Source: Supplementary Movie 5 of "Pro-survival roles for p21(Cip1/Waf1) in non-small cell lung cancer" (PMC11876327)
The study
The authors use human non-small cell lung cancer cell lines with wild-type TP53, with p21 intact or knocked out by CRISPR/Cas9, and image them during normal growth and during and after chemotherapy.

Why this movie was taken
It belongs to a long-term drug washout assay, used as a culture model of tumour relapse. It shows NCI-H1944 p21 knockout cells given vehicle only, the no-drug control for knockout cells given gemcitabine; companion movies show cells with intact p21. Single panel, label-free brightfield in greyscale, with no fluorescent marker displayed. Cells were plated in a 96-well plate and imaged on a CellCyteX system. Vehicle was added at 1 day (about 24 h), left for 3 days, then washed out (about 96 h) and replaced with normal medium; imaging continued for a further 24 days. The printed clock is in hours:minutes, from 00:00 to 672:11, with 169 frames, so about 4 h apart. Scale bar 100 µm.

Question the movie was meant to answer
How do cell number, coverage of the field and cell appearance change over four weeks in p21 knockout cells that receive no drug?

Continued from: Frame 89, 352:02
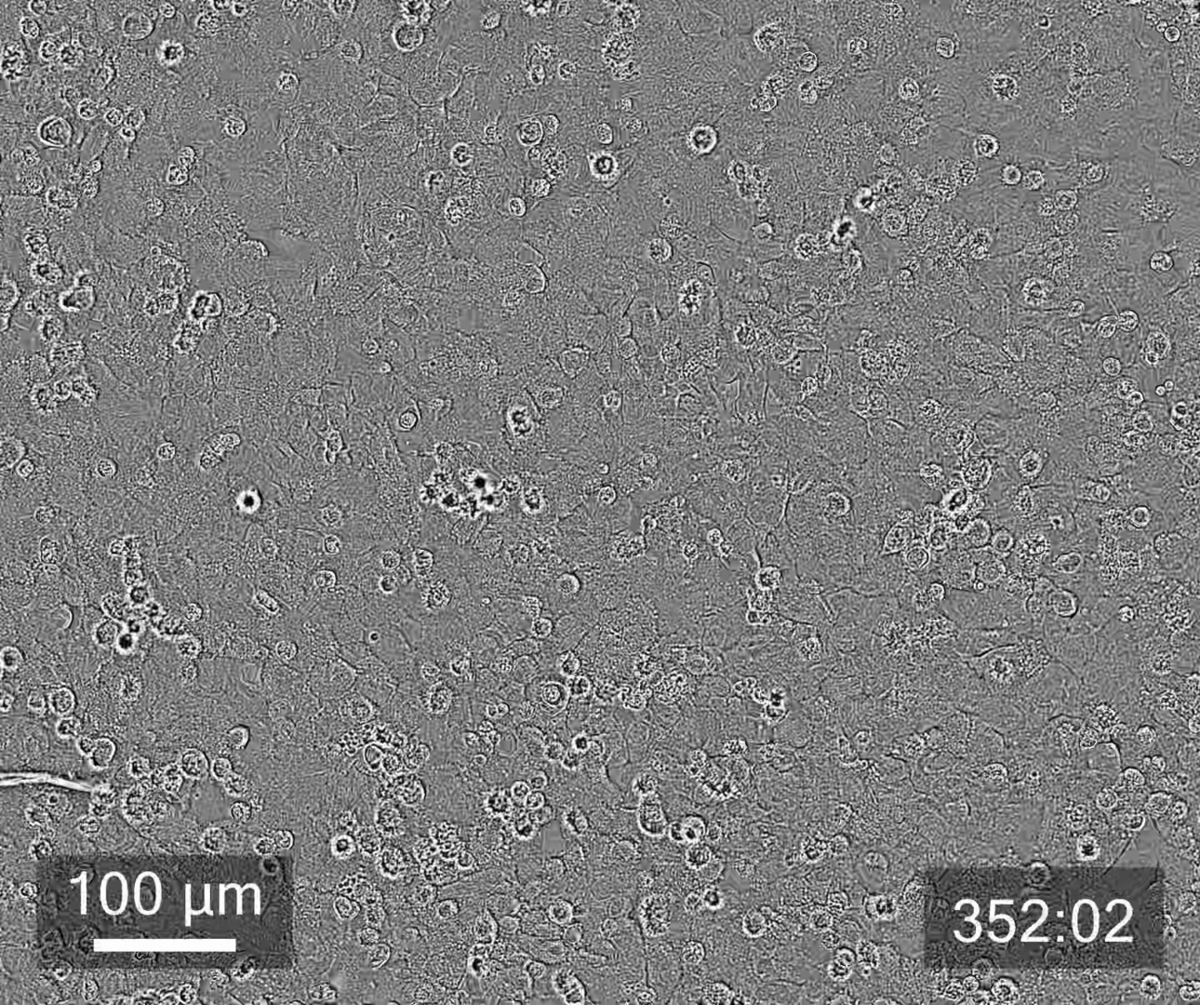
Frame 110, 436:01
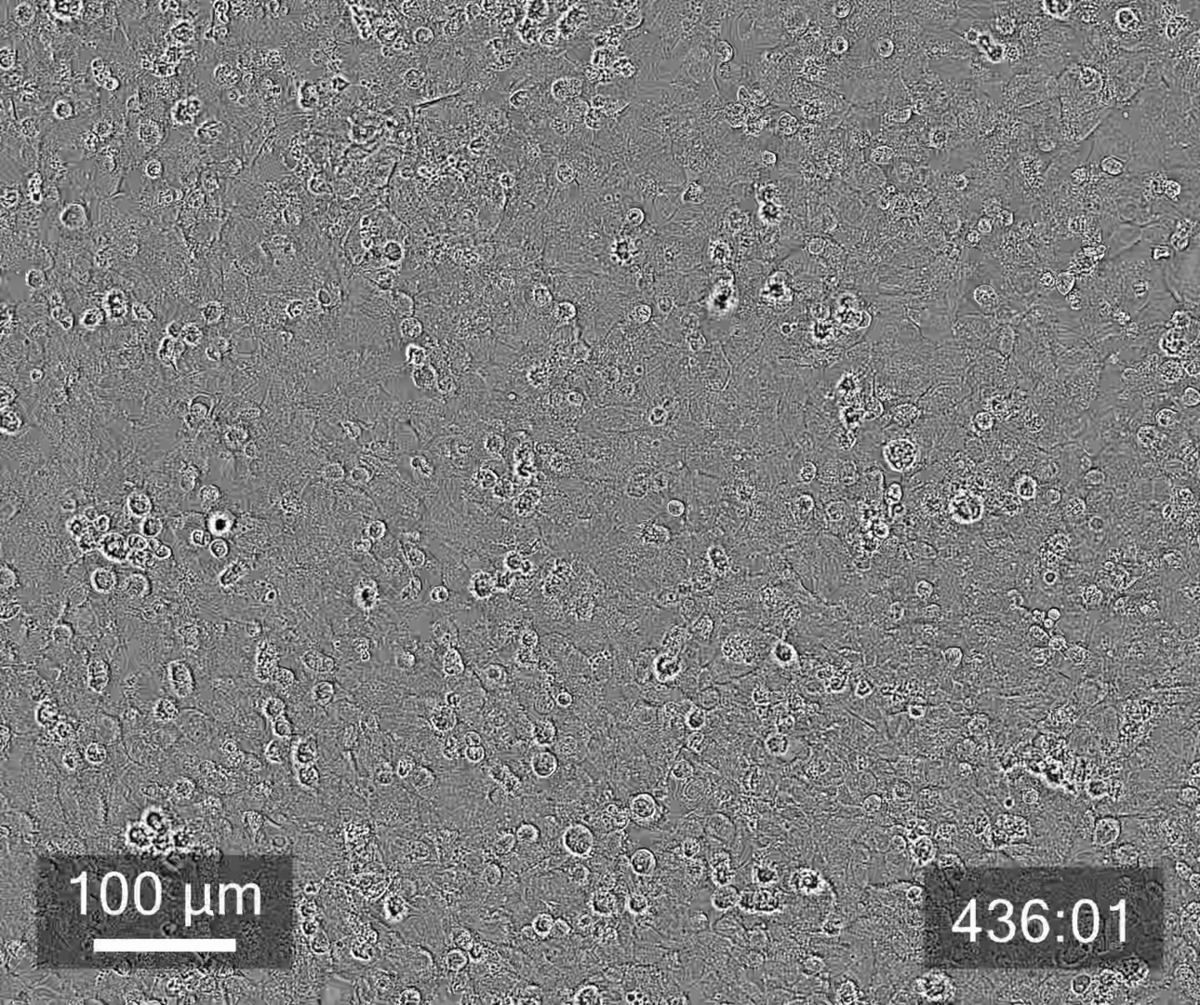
The knockout culture has settled into a rough steady state. The attached layer stays nearly continuous, and the loose population no longer climbs as it did from 280 to 336 h. If shedding continues, loss must roughly match it through breakdown, settling or drift out of view; slower shedding would look the same.

Clumps still form and disperse. Near the clock, a chain of rounded cells present at 408 h gives way to a compact, refractile mass close by at 424 h, opens into a loose row at 428–432 h, and becomes a ragged, granular patch by 436 h. This back-and-forth fits exchange and rearrangement of loosely held cells better than one group steadily degenerating. A broader granular patch in the upper-left part of the sheet at 424–436 h may be dying cells or debris on the layer.

Several round cells remain about 25 µm across, though ploidy cannot be judged. Fine, elongated borders between clumps show that spread cells persist about two weeks after washout, without evident net gain.

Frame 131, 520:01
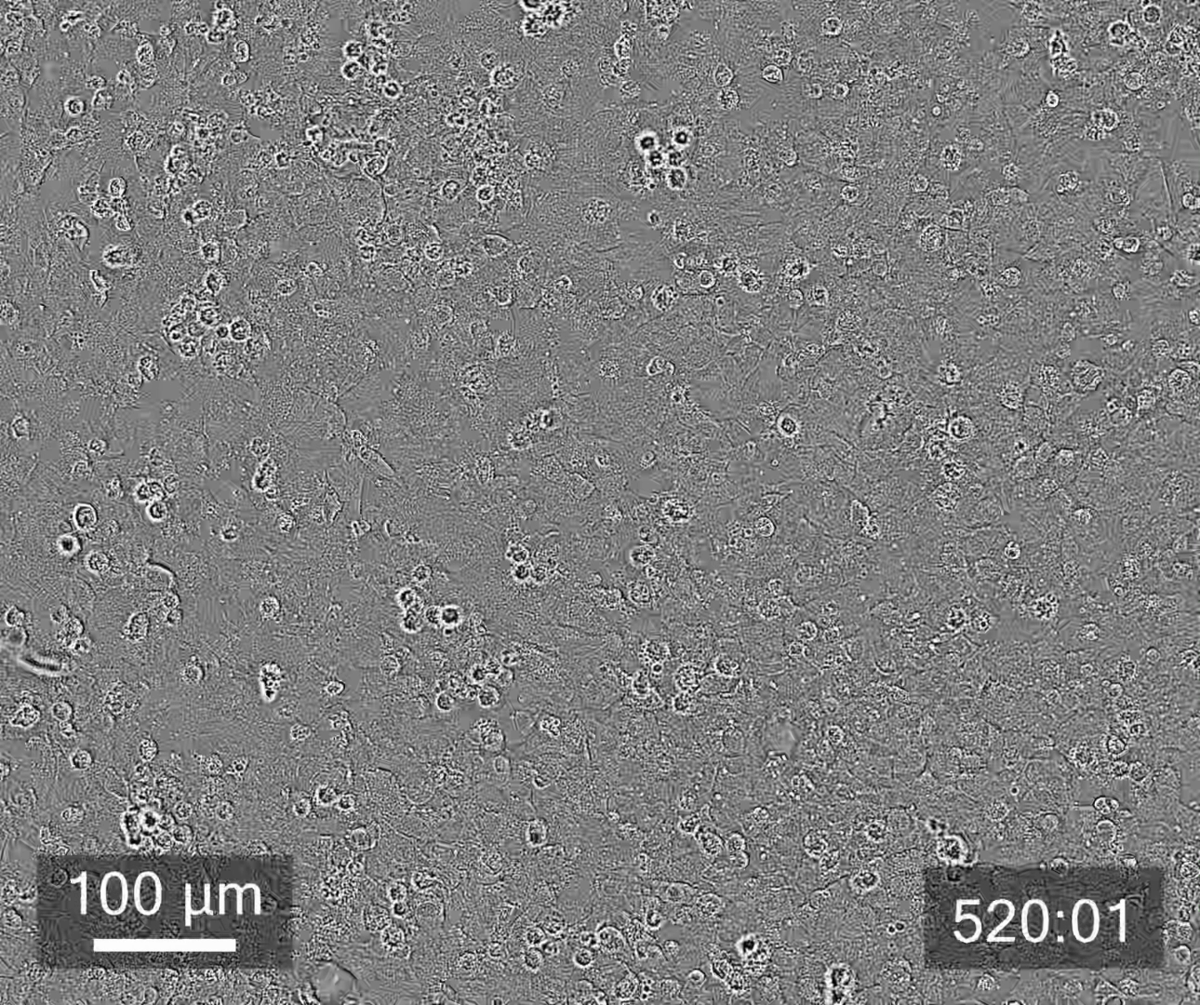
The knockout culture holds its attached layer through a third week, while its loose population slowly shifts and thins modestly. The thinning is gradual, beginning by about 460 h, and lies mainly in the lower half, where rounded cells are clearly sparser by 504–520 h and flat, branched cell borders remain between them; the upper-left region keeps its loose cells. Sharper focus at 492 h makes the later drop look more sudden than it is. Cells may have drifted away, broken down or resettled, so fewer rounded cells need not mean less division. The right-hand clump is compact at 448–464 h, looser at 480 h, dense again at 492 h and largely dispersed by 504 h, consistent with weak adhesion.

The granular upper-left patch lasts through 464 h, and distinct round cells occupy that area by 504–520 h. It is therefore better read as a site where cells keep collecting than simply as dying debris.

A smooth, rounded area roughly 25 µm across stays in the lower-right layer from 464 to 520 h. It could be a swollen or vacuolated cell, or a small fluid-filled blister beneath the sheet; brightfield cannot decide. Net growth remains unproven.

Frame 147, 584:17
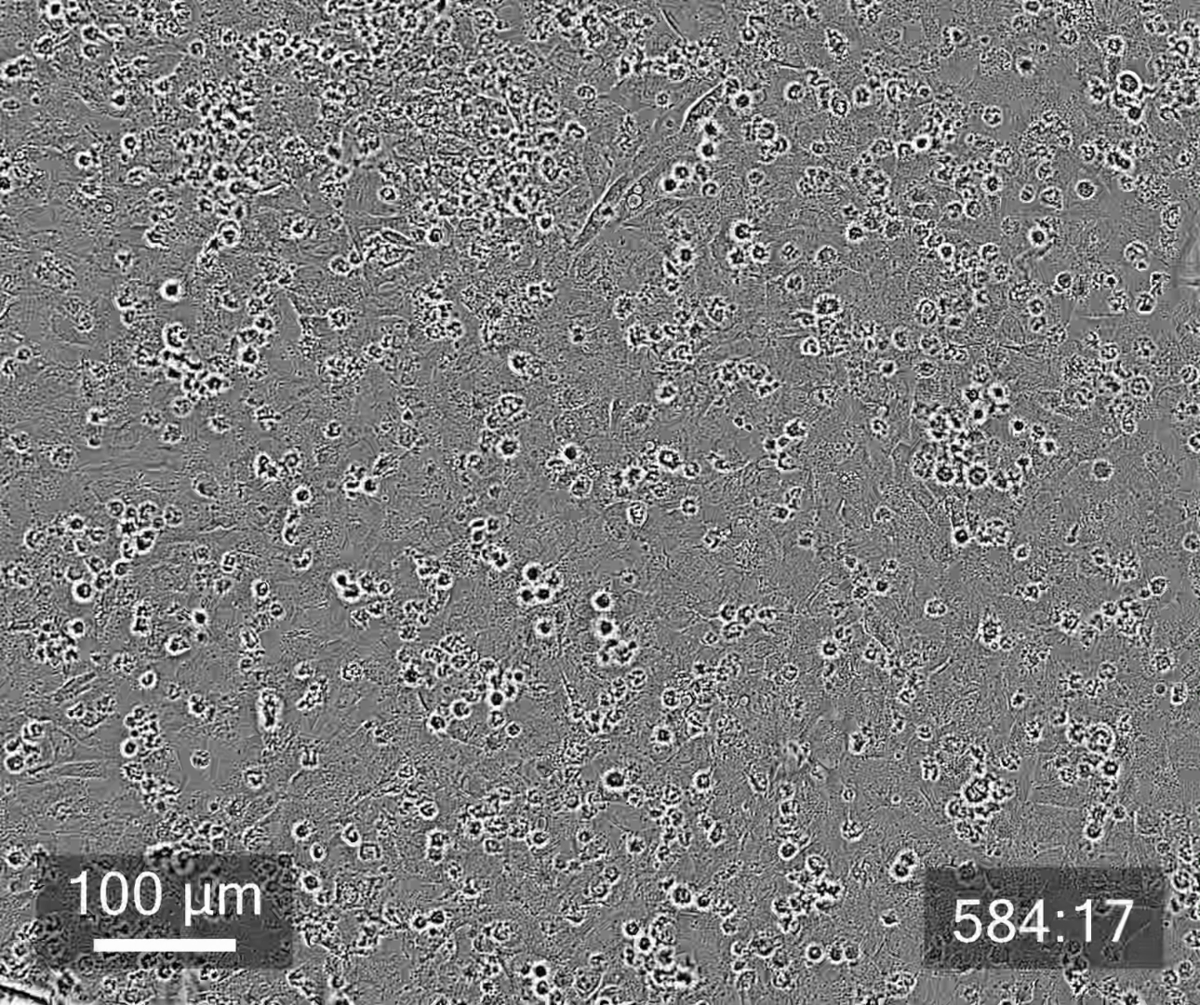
The attached knockout layer persists, and the apparent burst of rounded cells late in this interval is mostly a matter of focus rather than a change in the cells. Up to 564 h loose cells keep regrouping and accumulate most densely in the upper-left region, a lasting collecting site. Below it, a spindle-shaped cell stays near one place from 520 to at least 552 h, as expected of a cell held by substrate adhesions.

Small, dark-centred round cells then look far more conspicuous at 568:42, fade at 572 h, return at 576 h, fade at 580 h and return at 584 h. Division, death or detachment cannot reverse every four hours, and the main groups keep much of their arrangement throughout, so alternating focal planes explain the flicker. The late time stamp at 568:42 suggests the plate was handled, but no clearance of loose cells like that after 264 h follows in these frames. Elongated cells still run between the rounded ones.

The smooth lower-right area is still round and roughly 30 µm across at 572 h. Its stellate look at 584 h coincides with the sharper view of the loose cells, so it need not mean that a blister collapsed. Neither a growth burst nor mass death is established.

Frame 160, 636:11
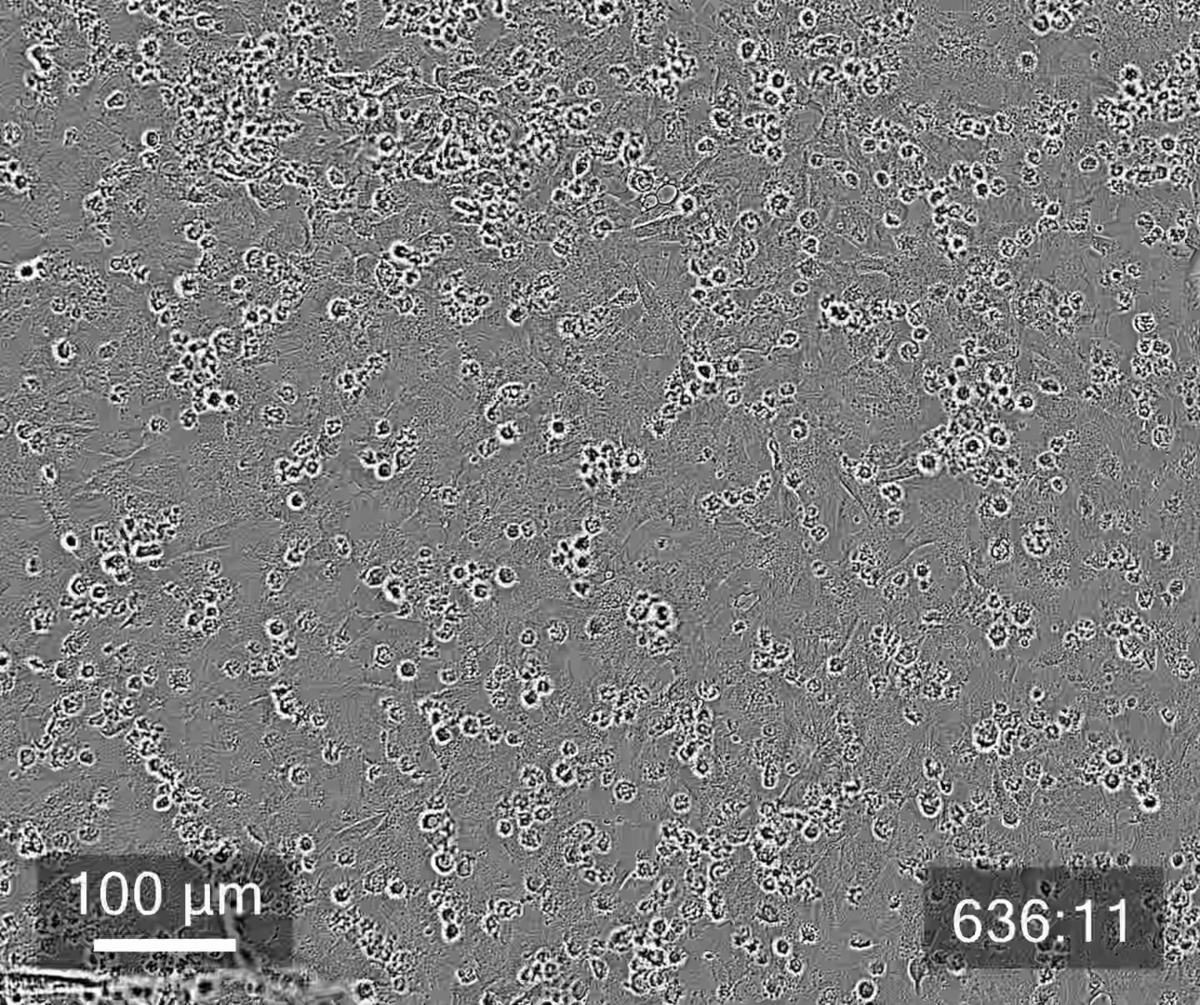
The knockout culture keeps its rounded population over an attached layer, with no clearance like that after 264 h. Rounded cells look fainter at about 604–624 h and sharp again by 628 h, but recurring groups at the left and right of the sheet remain recognisable through the dip, so focus explains it better than loss and regrowth. The smooth area in the lower-right layer follows the same alternation: it is round again at 612 h and stellate at 628 h, so it has persisted rather than collapsed, as a long-lived blister or swollen cell would.

Cells still regroup slowly, and the upper-left region remains the densest collecting site. Beside it, a spindle-shaped cell is accompanied from 592 h by smooth, thin-walled round compartments about 15 µm across, possibly vacuoles or fluid-filled blebs of a stressed cell.

A folded, fibrous structure at the lower-left edge comes and goes between frames and resembles one that entered from the left edge around 344–364 h, so it is probably a stray fibre rather than part of the sheet. Elsewhere spread cells persist, without clear net gain.

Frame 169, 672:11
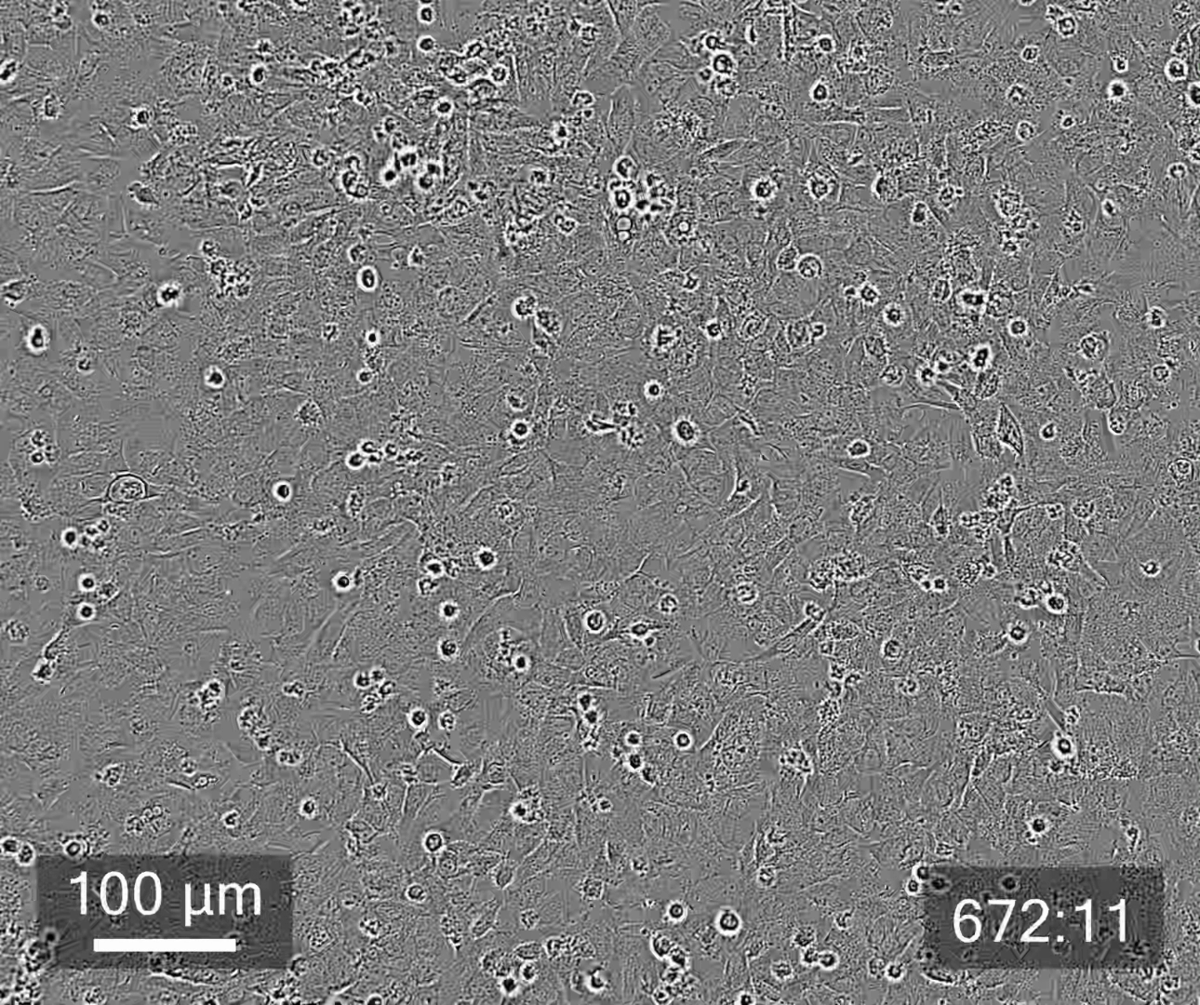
The knockout culture abruptly loses most of its loose population between 648 and 652 h, and the attached sheet survives again. Rounded cells fade at 640 h but return in similar places by 644 h, so that dip was focus; the later loss is still evident at 656–664 and 672 h, when focus is sharper, and exposes spread and spindle-shaped cells throughout. It resembles the clearance after 264 h, making fluid flow from a medium change likely. Mass death or respreading is less likely at this speed.

Several remaining single round cells stay nearly in place from 656 to 672 h, too long for ordinary mitosis. They are probably tethered and may be arrested or dying, though some brief divisions could fall between frames. The upper-left region keeps its clumps.

Over four weeks without drug, these cells multiply and fill the substrate early, then sustain a crowded layer with recurring loose cells; later net growth stays unproven.

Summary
NCI-H1944 cells keep p53 but lack p21, so p53 cannot use its main route for inhibiting CDK2 and holding RB active; contact, p27 and nutrients could still restrain them. At 00:00 the culture is sub-confluent, with many compact, beaded cells. Cell number rises by roughly a third in 16 h where it can be counted, while one cell fragments in an apoptosis-like way. Spreading and probable division reduce bare substrate from just over half the field to 23% at 28 h and under a tenth by 56 h. The sheet then stays nearly continuous through vehicle, the 96 h washout and the following weeks.

Above it, rounded cells accumulate, clump and disperse within hours, as expected of weak anchorage and drift. This population thins between 96:00 and 100:34, and is largely lost between 264:37 and 268:24 and again between 648 and 652 h. The companion knockout well given gemcitabine also changes abruptly in each of these steps, so fluid handling is the likely cause. After 268 h the population rebuilds from about 280 to 336 h, mostly single cells first and then clumps. Sudden apparent surges at 264:37 and from 568:42 to 584 h are mostly focus. The likeliest system is a crowded layer that keeps releasing or rounding up cells, with division roughly balanced by shedding and death. Slow turnover remains possible.

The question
Partly answered. Coverage is clear: scattered islands at 00:00 become a nearly continuous sheet by about 56–60 h, which persists at 128, 240, 436 and 672 h. Appearance is also clear: compact and polygonal cells become a flat, later partly spindle-shaped layer carrying a fluctuating rounded population (compare 240:00, 268:24, 336 h and 672:11). Cell number rises early, from about 90 to about 120 between 0 and 16 h in a countable part of the field. After confluence it is not resolved, because borders are hard to trace and loose cells drift or wash away, so later net growth is unproven. In the companion movies, p21-intact cells given vehicle also fill the field and collect loose cells, so neither feature needs p21 loss, whereas knockout cells given gemcitabine are thinned by about 100 h and nearly gone from their field after 268 h. One field per condition cannot show a difference in growth rate.

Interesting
The loose population returns within about 30 h of the presumed 264 h medium change. In other epithelia, crowding makes layers extrude cells that later die [PMC4337653]; this layer may do the same, making exhausted medium a less likely main cause. I am moderately confident; drift from elsewhere in the well could contribute. Collecting the floating cells, staining them for annexin V and caspase-3, and replating them would test viability, while EdU would show whether the sheet still divides.

Some round cells about 25–30 µm across persist for a day or more (for example about 128–152 and 180–212 h), too long for ordinary mitosis. They could be polyploid, mitotically arrested or swollen and dying; confidence in any one is low. A live DNA dye, phospho-histone H3 and faster imaging would separate these.

Spindle-shaped cells are conspicuous in the late sheet, including at 672:11, whereas the companion p21-intact vehicle field looks more like packed cobblestones at that time. Crowding may compress or align cells, or some may shift toward a mesenchymal state. Confidence is low, because clearance also exposes them and focus differs between wells. E-cadherin and vimentin staining over time in both genotypes, with membrane labelling, would test this.

